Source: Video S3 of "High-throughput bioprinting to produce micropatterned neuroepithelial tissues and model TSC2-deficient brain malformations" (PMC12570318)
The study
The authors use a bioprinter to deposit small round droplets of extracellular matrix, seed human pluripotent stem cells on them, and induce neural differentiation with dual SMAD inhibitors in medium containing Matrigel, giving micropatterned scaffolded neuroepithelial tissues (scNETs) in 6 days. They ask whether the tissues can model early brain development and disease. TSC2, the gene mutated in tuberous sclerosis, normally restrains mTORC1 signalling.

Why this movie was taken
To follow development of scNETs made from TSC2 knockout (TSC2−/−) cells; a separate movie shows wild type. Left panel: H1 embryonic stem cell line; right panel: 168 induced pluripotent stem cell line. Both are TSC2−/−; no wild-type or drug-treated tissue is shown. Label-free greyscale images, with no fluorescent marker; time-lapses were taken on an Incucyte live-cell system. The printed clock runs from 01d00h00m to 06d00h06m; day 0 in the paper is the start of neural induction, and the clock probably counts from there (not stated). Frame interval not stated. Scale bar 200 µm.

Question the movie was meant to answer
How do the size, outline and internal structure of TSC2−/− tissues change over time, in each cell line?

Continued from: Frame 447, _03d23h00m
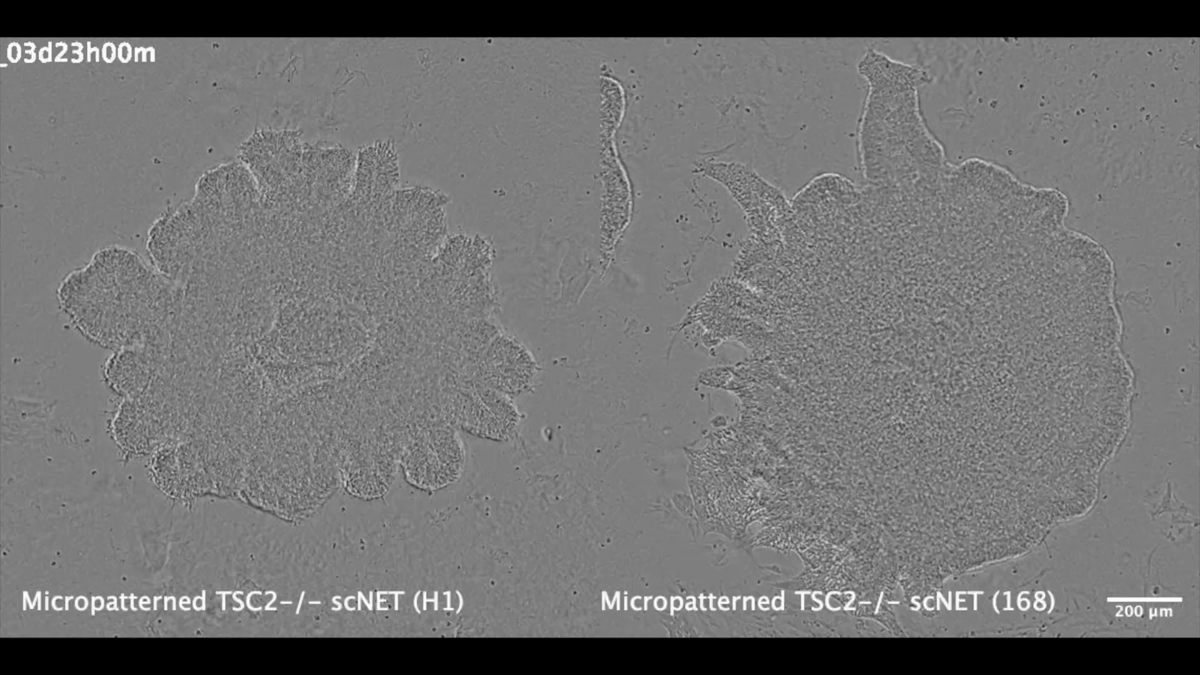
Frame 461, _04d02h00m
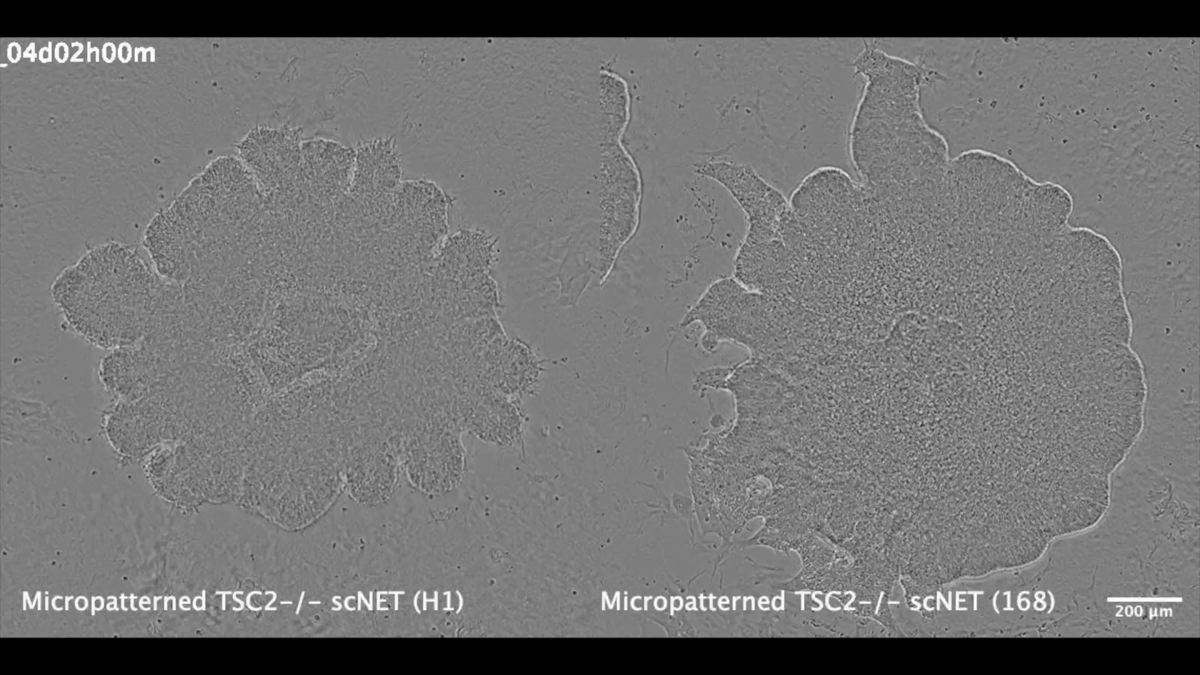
The contraction reverses within about three hours, so it was a transient response. In 168, the outer margin moves back out by roughly 35 µm and the large tongue broadens. The scalloped edge becomes smooth, bright-rimmed lobes again, and the advance quickens from about 4 µm in the first hour to over 10 µm in each of the next two. Edge cells have probably relaxed their actomyosin and re-extended on adhesions that survived. The neighbouring colony recovers alongside, which strengthens the case for a shared disturbance such as a medium change, and the rebound resembles the one after 01d23h. Along the spiky flank, the granular wedge flattens and smooth concave bays sharpen between anchored points, so tension persists there.

H1 recovers unevenly: its large tongue smooths and pushes outward slightly, while many lobes on the opposite flank keep fine points.

The central arcs in 168 reappear from about 04d00h and sharpen by 04d02h, evidence that relief or covered structures persist there, though focus may affect their visibility. The H1 compartment becomes more angular but stays open at roughly 300 µm.

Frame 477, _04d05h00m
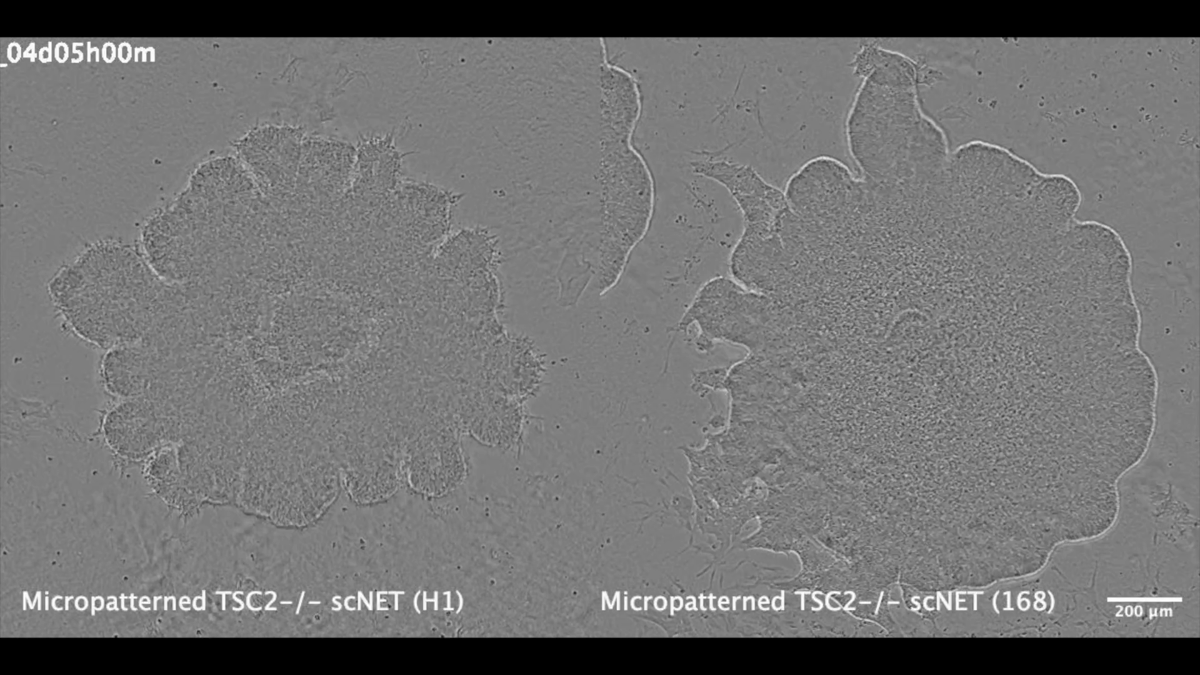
The 168 tissue moves beyond recovery into renewed spreading. Its outer margin advances another 25 µm or so in three hours, more than making up the roughly 50 µm lost, while lobes bulge beneath a continuous bright rim. The neighbouring colony advances similarly, so the outward movement is probably a shared response, with edge cells re-extending and relaxed tension releasing crowded tissue; three hours is short for growth alone. At the large tongue, a curved boundary forms across the tip by 04d05h, separating compact tissue from a thin, spiky cap. Cohesive cells have probably rounded up behind still-adherent ones, as along the spiky flank.

H1 widens only slightly and keeps its fine points, including on the large tongue, which I had described as smoothing. A broad lobe beside that tongue becomes divided by a shallow notch, suggesting uneven advance or local edge tension.

The 168 central arcs fade to one, and the H1 ring grows patchier at similar size; given earlier reappearances, neither shows closure.

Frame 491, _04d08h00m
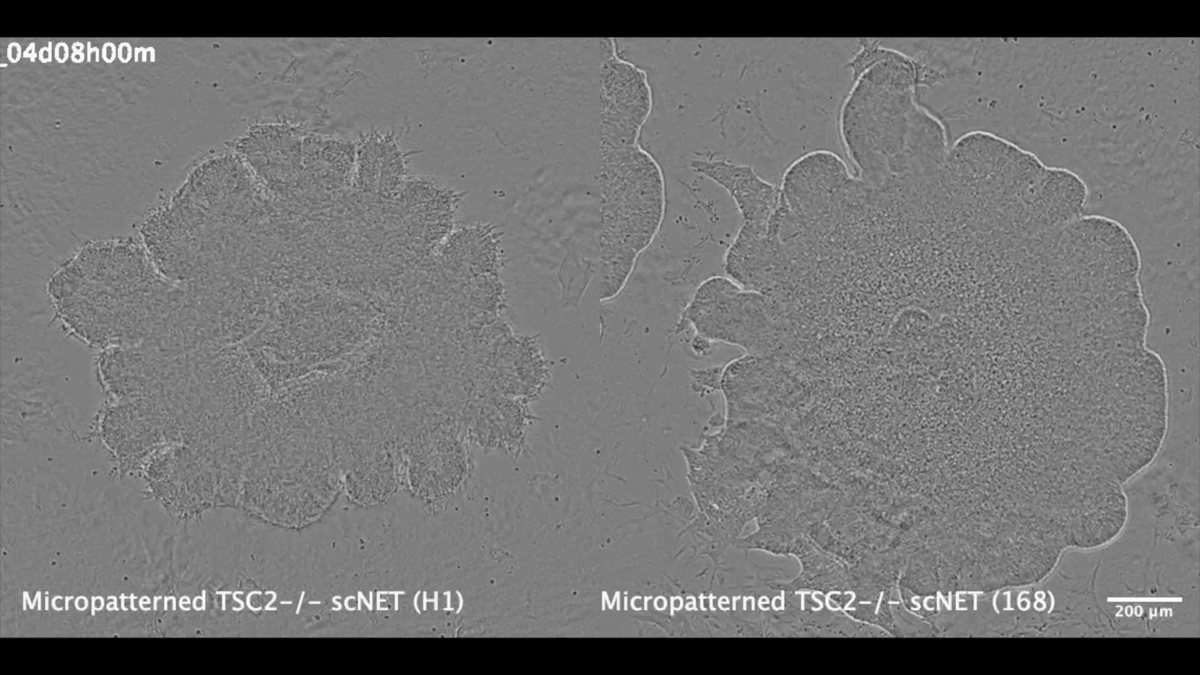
The 168 tissue keeps expanding at a steady pace rather than settling after its recovery. Its outer margin gains about 25 µm in three hours, close to 9 µm per hour, and lobes on the opposite side also edge outward. This is about twice the pace of day one and many times that of day three, and it matches the speed of the rebound after 01d23h. It has now carried the margin well beyond its position before the contraction, so a simple elastic rebound becomes less likely. Sustained cell crawling, flattening or growth pressure probably contributes, and the neighbouring colony's similar advance suggests a shared change in conditions. The lower outer lobe rounds up as its notches deepen, so edge cells still move as cohesive groups.

Between 04d07h and 04d08h, rough streaks reappear inside the 168 tissue near its spiky flank, and a second central arc returns. Local buckling is possible, but similar relief faded before.

H1 widens only slightly and keeps its fine edge points. Its central compartment flattens and becomes more angular, with a stronger lower boundary; it is reshaping, not closing.

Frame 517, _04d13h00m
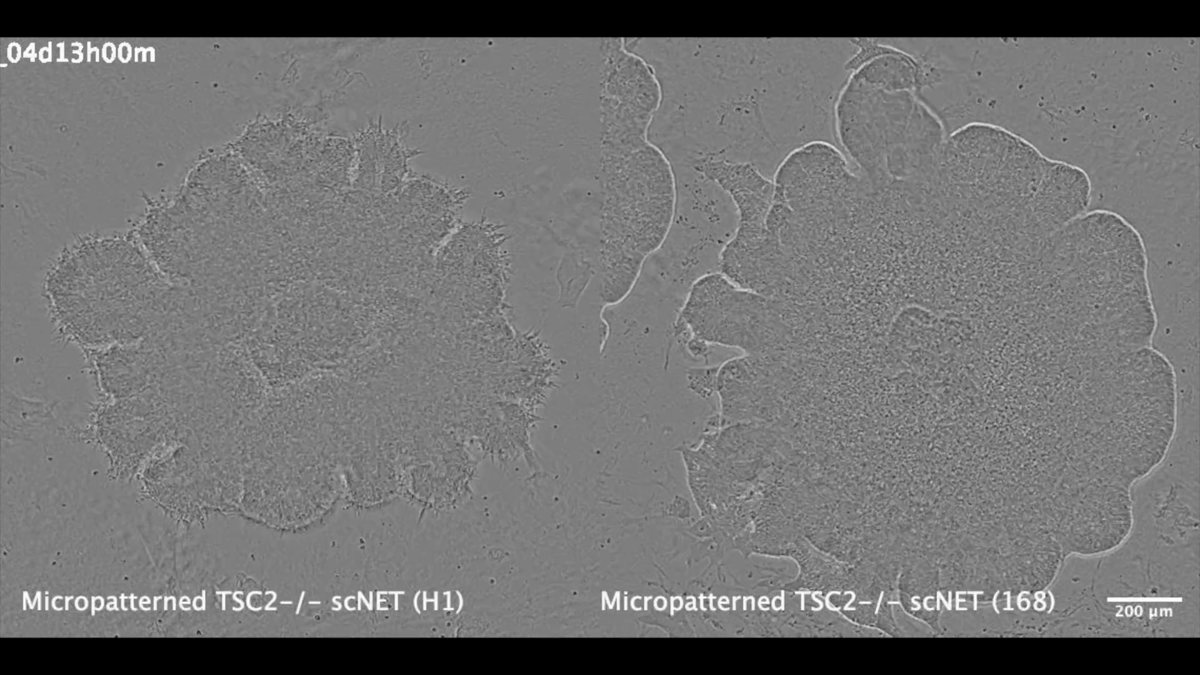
The 168 tissue is still spreading but now slowing: its outer margin gains only about 20–25 µm in five hours, roughly half the previous rate, so the expansion I described as steady was tapering. Fading recovery from the day-three contraction, or rising edge tension, could explain this. The neighbouring colony also advances by a similar small amount. The lobes keep their bright rims and notches, so the cells still move as cohesive groups, and the large tongue bulges sideways behind its thin, spiky cap.

The streaks near the spiky flank disappear by 04d10h, which argues against lasting buckling there. The two central arcs instead persist and join into a clearer scalloped boundary, consistent with stable relief or a covered compartment.

In H1, edge points lengthen, and one lobe opposite the large tongue draws out into a pointed extension by 04d13h. Its cells are probably crawling outward or being stretched between adhesions. The central compartment keeps its size with a fainter boundary, so closure is not shown.

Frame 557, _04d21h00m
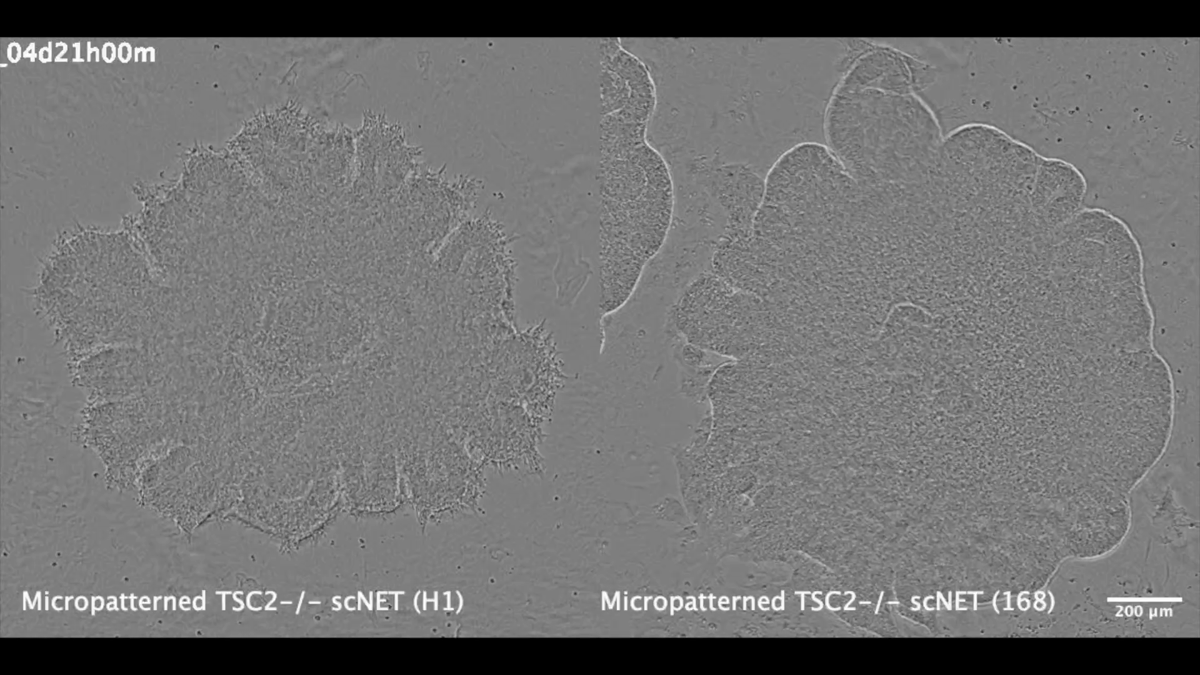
The 168 tissue stops expanding and holds its position. Its outer margin gains only a few micrometres over eight hours and the neighbouring colony's edge also levels off, so the post-contraction spreading has run its course, limited perhaps by edge tension or a balance between adhesion and cohesion. An apparent inward step at 04d21h carries tissue and background particles together by about 16 µm, so it is a shift of the field, not a contraction. At the same time, the concave bays and pointed sheet along the spiky flank blur and loose particles beside them fade, which is more likely a change of focus than a loss of edge tension. The plate may have been disturbed then, but the tissue did not visibly respond.

H1 instead widens by about 3–4%, while its lobes grow more uniformly spiky and the pointed extension is absorbed into a broader edge. Its edge cells are probably crawling outward through many adhesions, so the two lines differ in whether their margins are still migrating.

The 168 central boundary reduces to one arc by 04d15h, so I overstated its stability. The H1 compartment remains open, angular and faint.

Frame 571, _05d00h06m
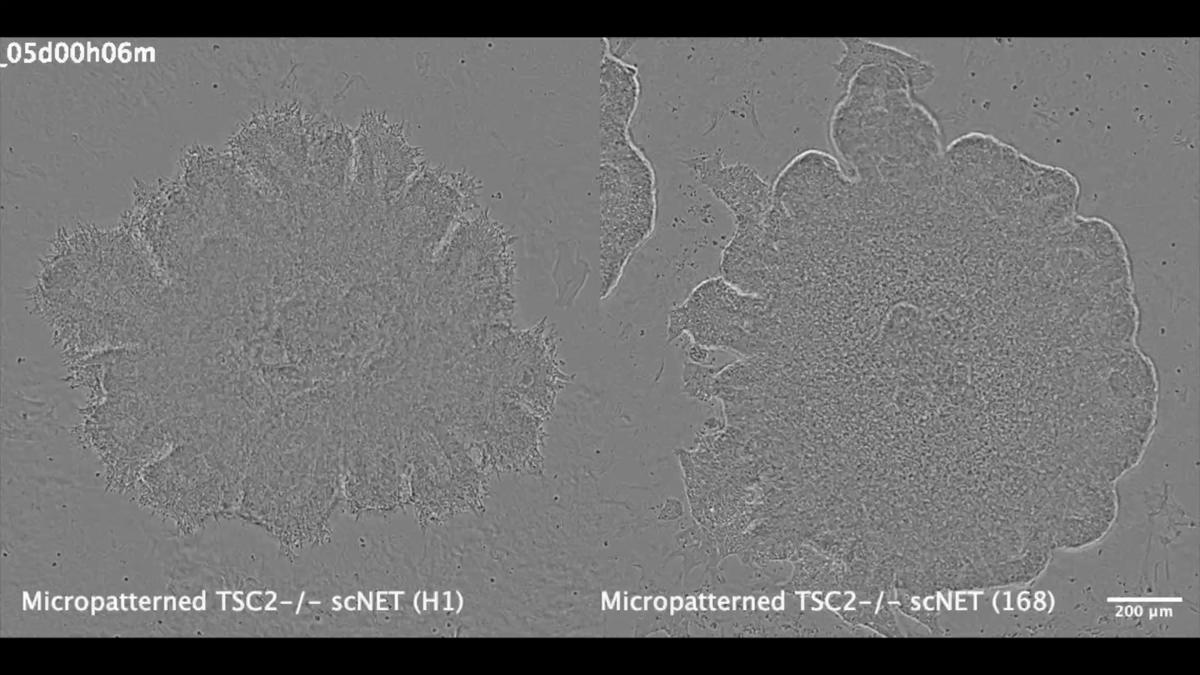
The 168 tissue contracts abruptly again, repeating its day-three response. Its outer margin holds until 04d23h, then draws in by about 30–40 µm by 05d00h06m, against a still background, while its smooth lobes become scalloped. The large tongue narrows behind a fan of thin, still-attached cells, and the pointed flank sheet condenses into a granular wedge. Actomyosin tension is probably pulling the cohesive tissue inward while strongly adherent edge cells stay anchored.

The neighbouring colony retracts by a similar amount. This, with the timing near a day boundary as at 01d23h and 03d23h, and the clock's off-schedule six minutes, favours a shared handling step such as a medium change, though none is shown. The spiky flank is sharp again and loose particles are visible beside it once more.

H1 hardly changes width and keeps its spiky lobes, suggesting firmer or more distributed adhesion. Its central boundary breaks into rough segments, perhaps local remodelling, without demonstrating closure.

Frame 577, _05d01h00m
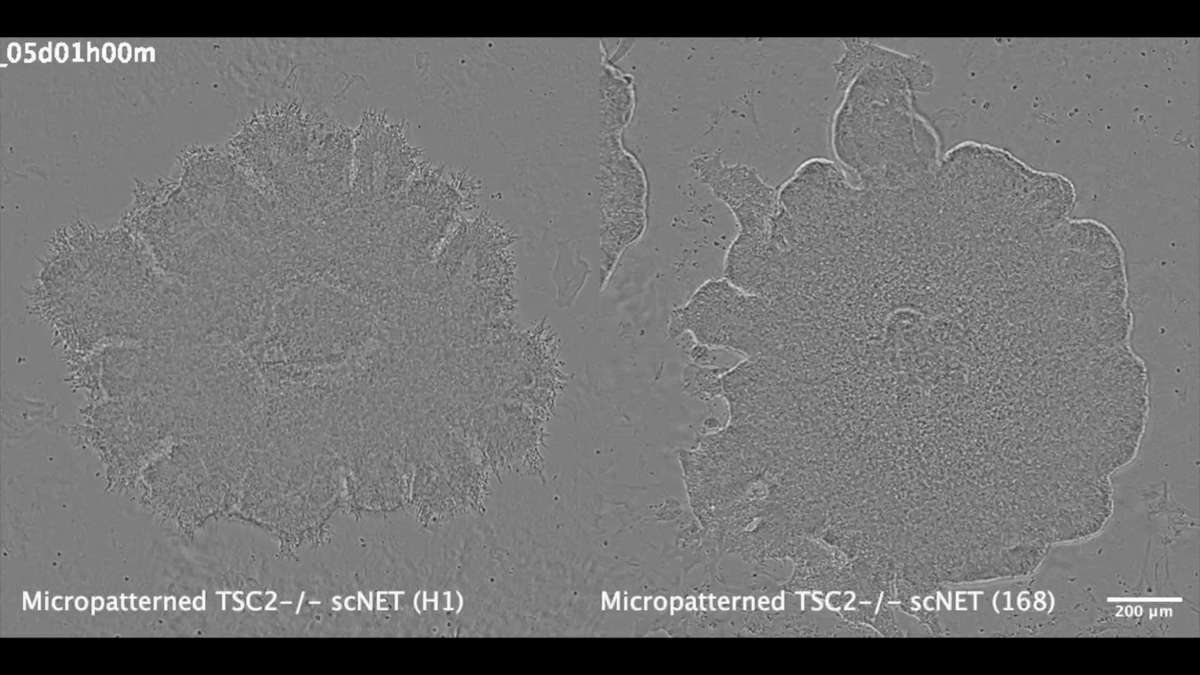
The 168 tissue keeps contracting instead of rebounding. Its outer margin and upper lobes draw in by roughly another 20 µm, bringing the total since 04d23h to about 45 µm on average and nearly 70 µm at some lobes. The neighbouring colony retracts by a similar amount, so a shared trigger remains likely. On day three, recovery was already under way about an hour after the contraction; this response lasts longer. Sustained actomyosin tension probably drives it, because the movement is too fast for cell loss or growth to be needed.

Anchoring decides where the tissue can yield. The large tongue tapers behind its still-attached cap, while along the spiky flank the tips stay put and the bays between them become deeper, smoother arcs, as expected for a contractile edge suspended between adhesions.

H1 keeps its size and spiky lobes. Its central boundary joins again into a flattened outline roughly 330 µm wide, so the fragmentation I described at 05d00h06m was temporary. In 168, the central arcs also sharpen as a pair; focus may contribute in both.

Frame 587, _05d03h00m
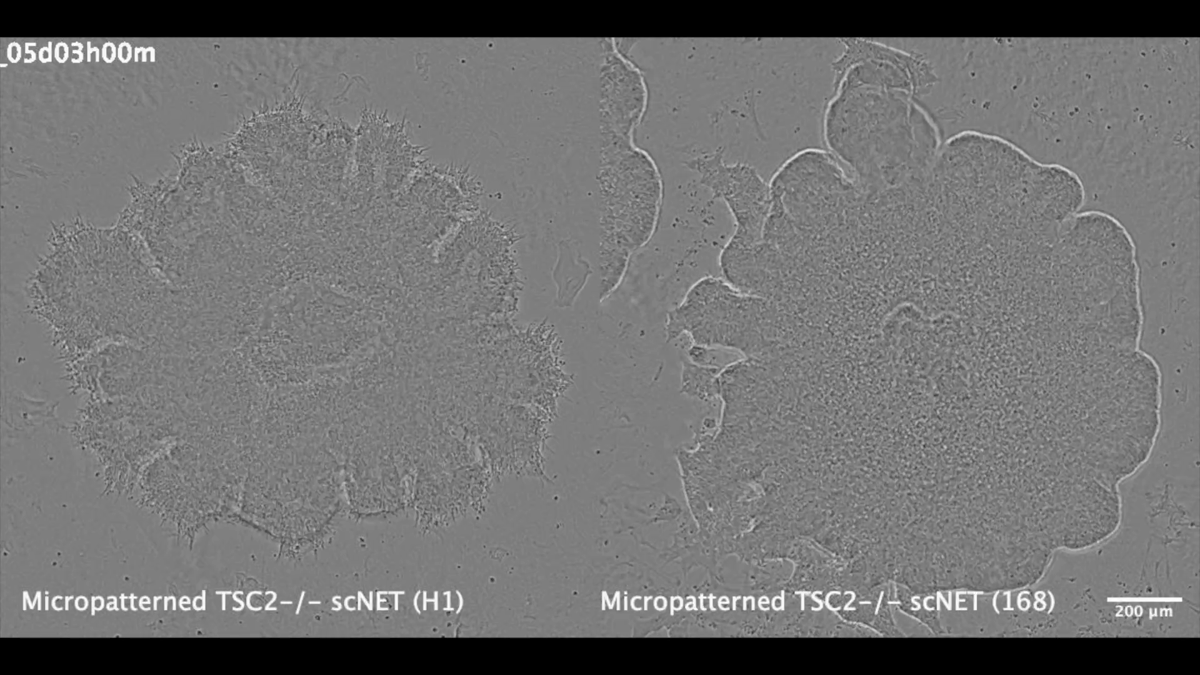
The 168 tissue has reversed its second contraction, so the tension I called sustained was a slower version of the same transient response. Its outer margin moves back out by roughly 30 µm, recovering about two-thirds of the average loss at about 15 µm in each hour. Small scallops smooth into broad lobes under a continuous bright rim. Edge cells have probably relaxed their actomyosin and re-extended over adhesive substrate they had just vacated. The neighbouring colony advances by a similar amount, again favouring a shared trigger.

In the large tongue, the tapered tissue rounds into a dome and a curved boundary returns beneath its adherent cap, as after the day-three event. Along the spiky flank, anchored tips hold while the edge between them changes little.

The 168 central arcs join into a scalloped line about 200 µm wide, suggesting persistent relief that focus may modulate. H1 keeps its size and spiky lobes; its central boundary fades without evidence of closure.

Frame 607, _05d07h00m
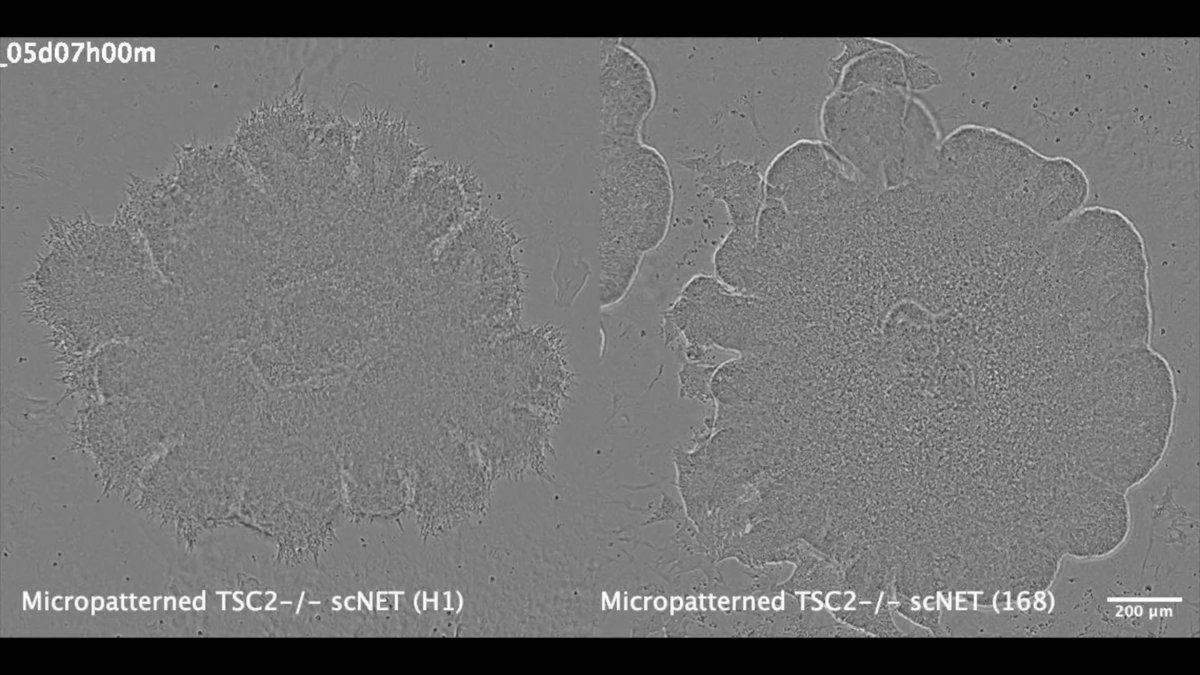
The 168 tissue completes its recovery from the second contraction. Its outer margin advances another 25–30 µm over four hours, bringing it back to, or slightly beyond, its position at 04d23h. The pace is about 7 µm per hour, half that of the initial rebound and somewhat below the spreading that followed the day-three event. Relaxation of contracted cells probably gave way to crawling, flattening and perhaps growth pressure. The notches move outward with the lobes, so cells advance as a coupled sheet, and the neighbouring colony again keeps pace. Along the spiky flank, one edge between anchored tips bulges outward, suggesting that tension there has partly eased.

In 168, the paired central line weakens toward one arc, while a separate short arc becomes visible nearby. Both may belong to the same covered compartment, with focus affecting which parts show. H1 keeps its size and spiky lobes; its central boundary is patchy, clearest as an angular lower edge, without evidence of closure.

